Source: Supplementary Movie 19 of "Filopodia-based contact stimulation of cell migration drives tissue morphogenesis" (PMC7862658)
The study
The authors remove developing testes from Drosophila pupae 33 h after puparium formation, keep them alive in organ culture, and film young muscle cells (myotubes) migrating over the testis. They test what Rho-family GTPases do in this migration.

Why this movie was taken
It compares myotubes with reduced Rac2 or Cdc42 with normal ones. Three panels, labelled left to right: WT (wild type), rac2 RNAi, cdc42 RNAi. The knockdowns are driven in muscle cells with mef2-Gal4. The marker is most likely FAT-EGFP, a reporter that targets cell–matrix adhesions, shown in inverted greyscale (darker means more signal). Spinning disc close-ups; the printed clock runs from 0 to 78 min over 40 frames, about 2 min apart. The length of the white scale bar is not stated for the movie; the matching figure panels use 10 µm.

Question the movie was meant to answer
Does lowering Rac2 or Cdc42 change the cell–matrix adhesions of myotubes, and if so, how?

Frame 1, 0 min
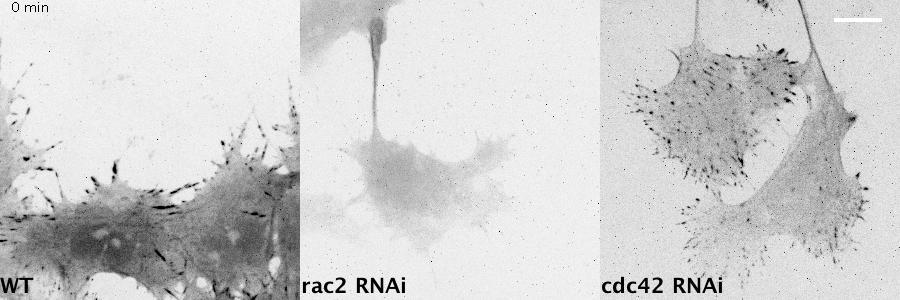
These are young myotubes, muscle cells that migrate as a connected sheet over the testis, which they will later wrap. To move, each cell pushes out actin-rich protrusions and anchors them to the matrix through integrin adhesions. The marker, probably FAT-EGFP, carries a focal adhesion-targeting domain, so dense plaques report adhesions while the diffuse haze is unbound reporter in the cytoplasm. In many migrating cells, Rac drives branched actin and promotes new adhesions, although fibroblasts lacking Rac still spread and form focal adhesions (PMC3817791); Cdc42 promotes filopodia and polarity. Here each is reduced in muscle to see what happens to adhesions.

At the start, wild-type myotubes lie side by side and send thin, finger-like protrusions into the cell-free space. Elongated plaques sit along these fingers and the free edge, many roughly in line with the protrusion, as expected of adhesions under tension. Others lie farther back, some probably near cell borders.

The rac2 RNAi cell is nearly plaque-free, with diffuse reporter only, and hangs from other cells by a long tether. Its haze is about a third as strong as in wild type but similar to that of the cdc42 RNAi cells as displayed, where plaques are obvious; dimness alone is therefore unlikely to hide strong adhesions, though focus or display scaling could hide faint ones. The cdc42 RNAi cells keep many adhesions, but these are small, numerous and scattered under one cell as well as around the margins. These cells also trail thin tails and look poorly joined, suggesting weakened cohesion.

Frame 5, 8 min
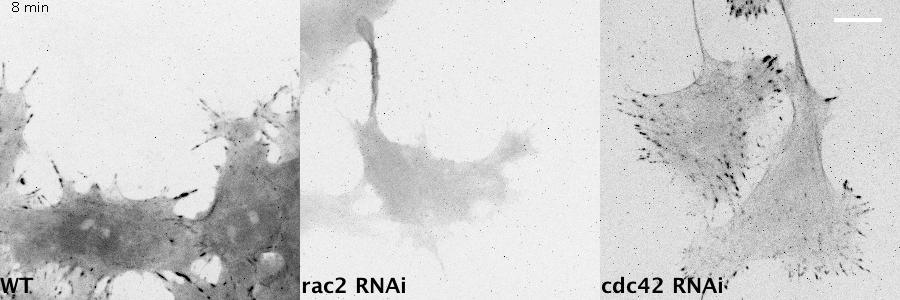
Wild-type myotubes are turning over adhesions within minutes and reshaping their edge around the ones that remain. The right-hand cell pushes its front farther into the free space, forming new small plaques on its leading fingers. Behind it, several plaques near the neighbouring cell fade within about 2-4 min, and a small gap there widens into a smooth, concave, plaque-poor edge. Probably, losing these anchors lets actomyosin tension pull the edge inward. A finger spanning the gap keeps its plaque while its far end comes free, so release is local and the cells stay joined below.

The rac2 RNAi cell still moves its processes without resolvable plaques. Its tether shortens and turns wavy, suggesting it has gone slack. The first cdc42 RNAi cell loses many central adhesions but keeps marginal ones, some now larger, so the earlier scattered pattern was partly transient. Its neighbour spreads a broader, plaque-edged base, so adhesion assembly continues despite the knockdown.

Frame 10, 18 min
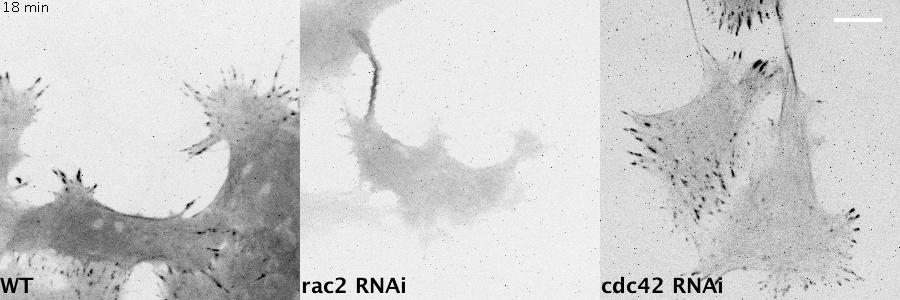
Wild-type myotubes are now concentrating adhesions where they push out and clearing them where the edge is under tension. The right-hand cell fans out a front of radial fingers, each carrying small plaques, while the free edge between this front and the left-hand finger cluster loses most plaques and becomes a smooth arc, probably pulled taut by actomyosin. The finger spanning the earlier gap keeps a shrinking plaque. Below it, a hole between the cells is crossed by a thin strand, narrows and closes by 18 min, with elongated plaques nearby, so cells reseal gaps as well as open them.

The rac2 RNAi cell redistributes rather than spreads: it withdraws its lower processes and thins its side arm, yet pushes a new, pointed bump from its upper margin from about 10-14 min, still without resolvable plaques. Its overall area barely changes, so protrusion has started without robust anchors.

The first cdc42 RNAi cell develops fewer, coarser, aligned plaques as its upper margin draws inward and its lower, plaque-rich end pushes forward. Its neighbour loses a side plaque as that spike retracts. Adhesions can therefore grow and disassemble with Cdc42 reduced, and this cell can still advance on one side while it retracts on another.

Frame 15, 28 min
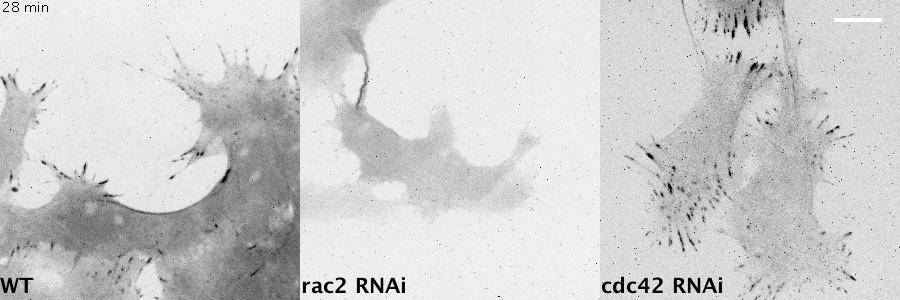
Wild-type myotubes exchange one set of anchors for another without losing the taut edge. The finger that spanned the earlier gap loses its plaque by 20 min. Small, rounded bulges then appear along the freed edge, perhaps brief lamellipodia or blebs as tension drops, and are gone by 28 min. At 26 min a new plaque forms on that edge and lengthens along it, probably as actomyosin cables pull on it and restore the smooth arc. Meanwhile the front extends longer, plaque-tipped fingers, while plaques inside the sheet below the arc largely disassemble.

The rac2 RNAi cell draws in its lower processes while its upper bump grows into a lobe. Its faint neighbour extends along its lower side, leaving the hole between them open, and the upper cell's thin margin reaches its flank beside the tether by about 26-28 min. It still shows no resolvable plaques, so it is protruding and making contact without robust anchors.

The cdc42 RNAi cells still remodel adhesions. The first cell withdraws its upper flank while its remaining plaques lengthen and its lower front keeps advancing, shifting the whole cell in one direction. Its neighbour sprouts new plaque-bearing spikes high on its flank, near its tail, and hollows out below them. Protrusion in this second cell seems poorly confined to one front, consistent with weakened polarity.

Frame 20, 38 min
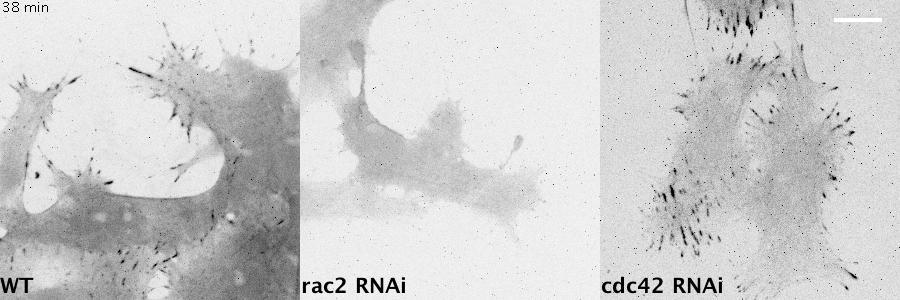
Wild-type myotubes are advancing into the free space by moving past fixed anchors, then dismantling them. On the taut arc, the plaque formed earlier stays strong until about 32 min and is joined by a second, which peaks then. Both stay almost in place as the edge creeps beyond them, then fade to faint traces by 36-38 min, as expected of matrix adhesions that are left behind and disassemble. The arc's floor flattens upward too. The forked process loses its link to the front above and stays on the arc as a thin sheet, while new plaque-tipped fingers grow from the front's inner margin. One leading finger matures a long, dense plaque, probably under rising tension.

The rac2 RNAi cell goes on enlarging its upper lobe and broadens a fainter lobe low on its far side, part of which may be the overlapping neighbour, still with no resolvable plaques. Its side arm thins to a bulb-ended thread, and the openings beside its tether and lower neighbour narrow or close. Its territory grows slowly, so spreading does not wait for robust adhesions.

The first cdc42 RNAi cell retracts its side spikes by 34 min, then builds plaques on its upper flank. Its neighbour fills its outer flank and extends plaques into the gap between them while its base shrinks, supporting poorly confined protrusion.

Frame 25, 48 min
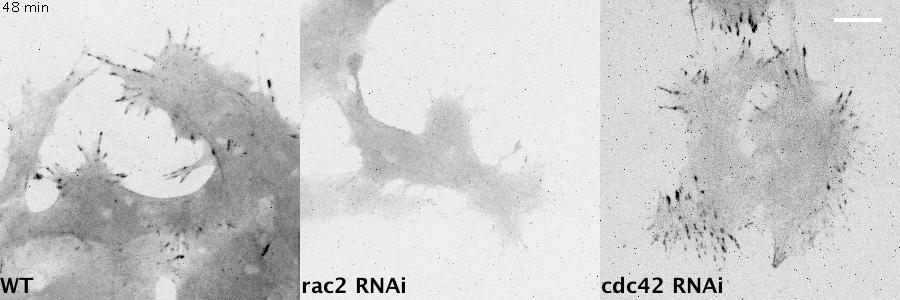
Wild-type myotubes are now bridging the free space from both sides, so part of the open edge becomes an enclosed gap. The left-hand cell's finger cluster stretches into a thinner process that meets the front's long, plaque-bearing finger around 44-46 min and stays in contact, perhaps an early cell-cell junction. Below, the lower cell sends new plaque-tipped fingers into the gap, and the forked process gains longer plaques along its prongs by 48 min. The arc's floor remains smooth and nearly plaque-free, as expected of a tensioned edge.

The rac2 RNAi cell pushes its upper lobe farther out and, from 40 min, rings it with fine, filopodium-like spikes that carry at most faint specks, still with no convincing plaques. The opening beside its tether closes as it meets the upper cell, while slits open along its lower neighbour. It gains contact on one side and loses it on the other, so its junctions are unstable rather than absent.

In the cdc42 RNAi pair, the second cell's basal corner plaque weakens by 40-42 min and its broad base then collapses into a pointed tail by 46 min: anchor loss precedes retraction. Its outer flank keeps many plaques, while the plaque-lined gap between the cells narrows, so these cells can still come together.

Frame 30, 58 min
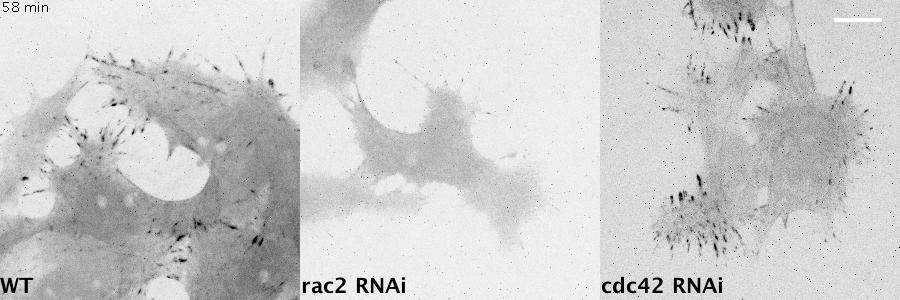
Wild-type myotubes are closing the enclosed gap by anchoring fingers first and then filling in sheet between them. The lower cell's fingers carry long plaques at 50 min, cytoplasm spreads between them by 52 min, and fresh plaques form at the new tips by 54 min. By 58 min this process reaches the cells opposite, splitting the gap into smaller, rounded holes, probably with taut rims. The forked process loses its plaques by 52 min, thins to a strand and by 56 min collapses, leaving a small fragment near the rim; brief bulges on that rim at 52 min again follow the loss of an anchor. A plaque-bearing spike from a notch in the rim is brief. The front's upper margin flattens and long streaks align along it, perhaps adhesions under tension as the bridge pulls.

The rac2 RNAi cell widens its upper lobe and lengthens one spike from it to well beyond the others, while its tether thins to a thread and its bulb-ended thread shrinks. Spikes can thus form and extend without robust plaques.

In the cdc42 RNAi pair, the second cell's pointed tail slides inward from 48 min with its tip still dense, and the tip fades only by 56-58 min, so this tip travels with the tail rather than holding it in place. Many outer-flank plaques fade. The first cell keeps its dense basal cluster while its side thins, so anchorage outlasts advance.

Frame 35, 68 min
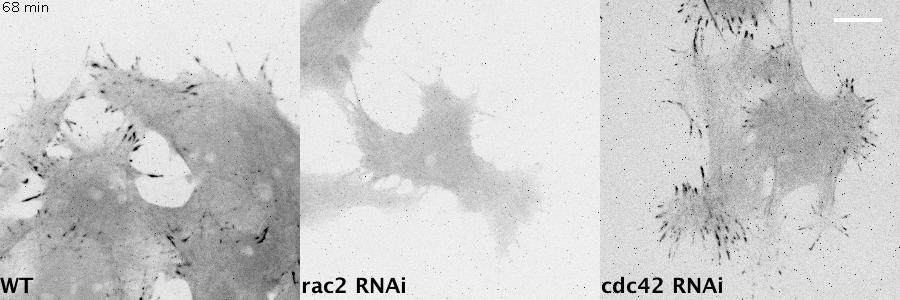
Wild-type myotubes keep shrinking the enclosed gap, and adhesion assembly again precedes filling. The lower cell sends a thin finger into the largest hole by 62 min; its faint plaque becomes long and dense by 66-68 min, while the cell edge bulges forward around its base. This fits a protrusion whose anchor strengthens under load. The opposing notch spike disappears over the same period, leaving a smoother rim, and the small hole on the left narrows to a slit. Within the sheet, plaques continue to appear and fade in new places.

The rac2 RNAi cell holds the larger outline it has gained: its upper lobe stays broad while its longest spike shortens and its side thread is nearly gone, without clear plaques. Fine strands divide the openings beside its lower neighbour and link it to the upper cell, so it keeps testing contacts.

In the cdc42 RNAi pair, the upper opening fills, and the second cell builds plaques along its side facing the first cell as well as its outer flank. Its base hollows into smooth arcs, yet one tail ends in a new fan of plaques by 68 min. The first cell's basal cluster splays radially. Adhesion assembly remains vigorous but points in several directions, consistent with poor polarity.

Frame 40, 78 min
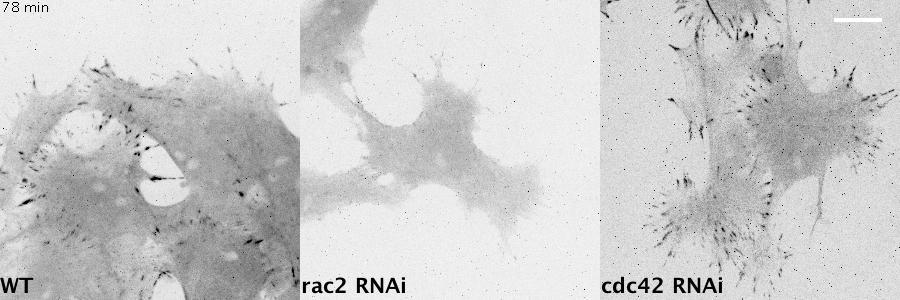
Wild-type myotubes now close much of the enclosed gap with a thin sheet, and its open area roughly halves in these 10 min. Tiny plaques dot the upper hole by 70-72 min and haze thickens there from 74-76 min, as expected of a lamella making adhesions while still too thin to show much cytoplasm; the left slit fills similarly. In the right-hand hole, the plaque-bearing finger reaches the opposite rim by 76-78 min, splitting the opening as it narrows. A dense plaque cluster deeper in the sheet peaks at 72-74 min, then largely disassembles.

The rac2 RNAi cell broadens its link to the upper cell and nearly closes the slit beside its lower neighbour. One small, dense spot on a spike of its upper lobe persists in nearly the same place from 70 min, probably a single adhesion, while the rest of the cell stays nearly plaque-free. Contact and protrusion can therefore proceed with very few robust adhesions.

In the cdc42 RNAi pair, the second cell's tail fan disappears by about 72-74 min and its base draws into one thin tail, while its outer flank extends plaque-tipped spikes. The first cell's basal cluster spreads toward it. Overall, rac2 knockdown leaves few detectable adhesions; cdc42 knockdown leaves many, turning over but poorly oriented.

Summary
Wild-type myotubes migrate as a connected sheet by anchoring fingers to the matrix, spreading between them, then dismantling the anchors; the dense plaques probably report integrin adhesions. From 0 to 18 min, adhesions concentrate on advancing fingers while the free edge between them clears into a smooth arc, probably under actomyosin tension. Plaques that form on this arc at 26-32 min stay nearly in place as the edge passes, then fade by 36-38 min, with the last traces gone by 44 min. Processes from opposite sides meet at 44-46 min and enclose a gap, which plaque-tipped fingers subdivide by 58 min; its open area falls by about four-fifths by 78 min as thin sheet fills in.

The rac2 RNAi cell keeps changing shape and does gain ground: it grows an upper lobe from about 10-14 min, rings it with fine spikes from 40 min, and covers roughly a third more area by 78 min than at 28 min (some may be overlapping neighbour). It does this almost without plaques. The cdc42 RNAi cells assemble and lose many plaques throughout. The first advances one plaque-rich end until about 30 min and then stalls there while other sides protrude; the second cell's base collapses into a tail by 46 min after its corner plaque weakens.

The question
The movie answers partly. Lowering Rac2 leaves almost no detectable adhesions: diffuse reporter persists with at most faint specks until one small, lasting spot forms on a spike at 70-78 min, while wild-type cells carry plaques in every frame. The rac2 RNAi haze is weaker than wild type's but about as strong as in the cdc42 RNAi cells as displayed, where plaques are plain, so dimness alone is unlikely to explain the loss; focus and display scaling could still hide small adhesions. This fits a need for Rac2 in forming or maturing adhesions here, although fibroblasts without Rac still make them (PMC3817791). Lowering Cdc42 does not abolish adhesions. In the first cell they change from small and scattered (0 min) to fewer and coarser (18 min), then both cells form marginal clusters pointing several ways (38-78 min), suggesting altered distribution more than blocked assembly. One field per genotype, without measured adhesion lifetimes, cannot establish how general these differences are.

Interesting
First, the wild-type free edge becomes smooth where it loses plaques (4-18 min), and small bulges appear briefly after an anchor is lost (20-26 and 52 min). Adhesion loss may let a contractile cable shape the edge; in another movie of this study, F-actin lines similar smooth arcs, and myosin II is needed for a complete testis muscle sheath (PMC5769643). The association is clear, the cause moderately likely; film myosin with adhesions and cut the edge by laser to measure recoil.

Second, a finger crossing the wild-type gap gains a long, dense plaque (62-68 min) and reaches the opposite rim by 76-78 min. It may strengthen under load and help pull the gap shut. I am moderately sure; ablate the finger, or use a tension sensor, and measure closure.

Third, the rac2 RNAi cell makes spikes, enlarges a lobe and broadens contact with neighbours with hardly any plaques, so protrusion, spreading and contact may need less Rac2 than adhesion maturation does. Confidence is low to moderate given one cell and possible residual Rac2; image actin, integrin and N-cadherin at matched brightness in a rac2 null.

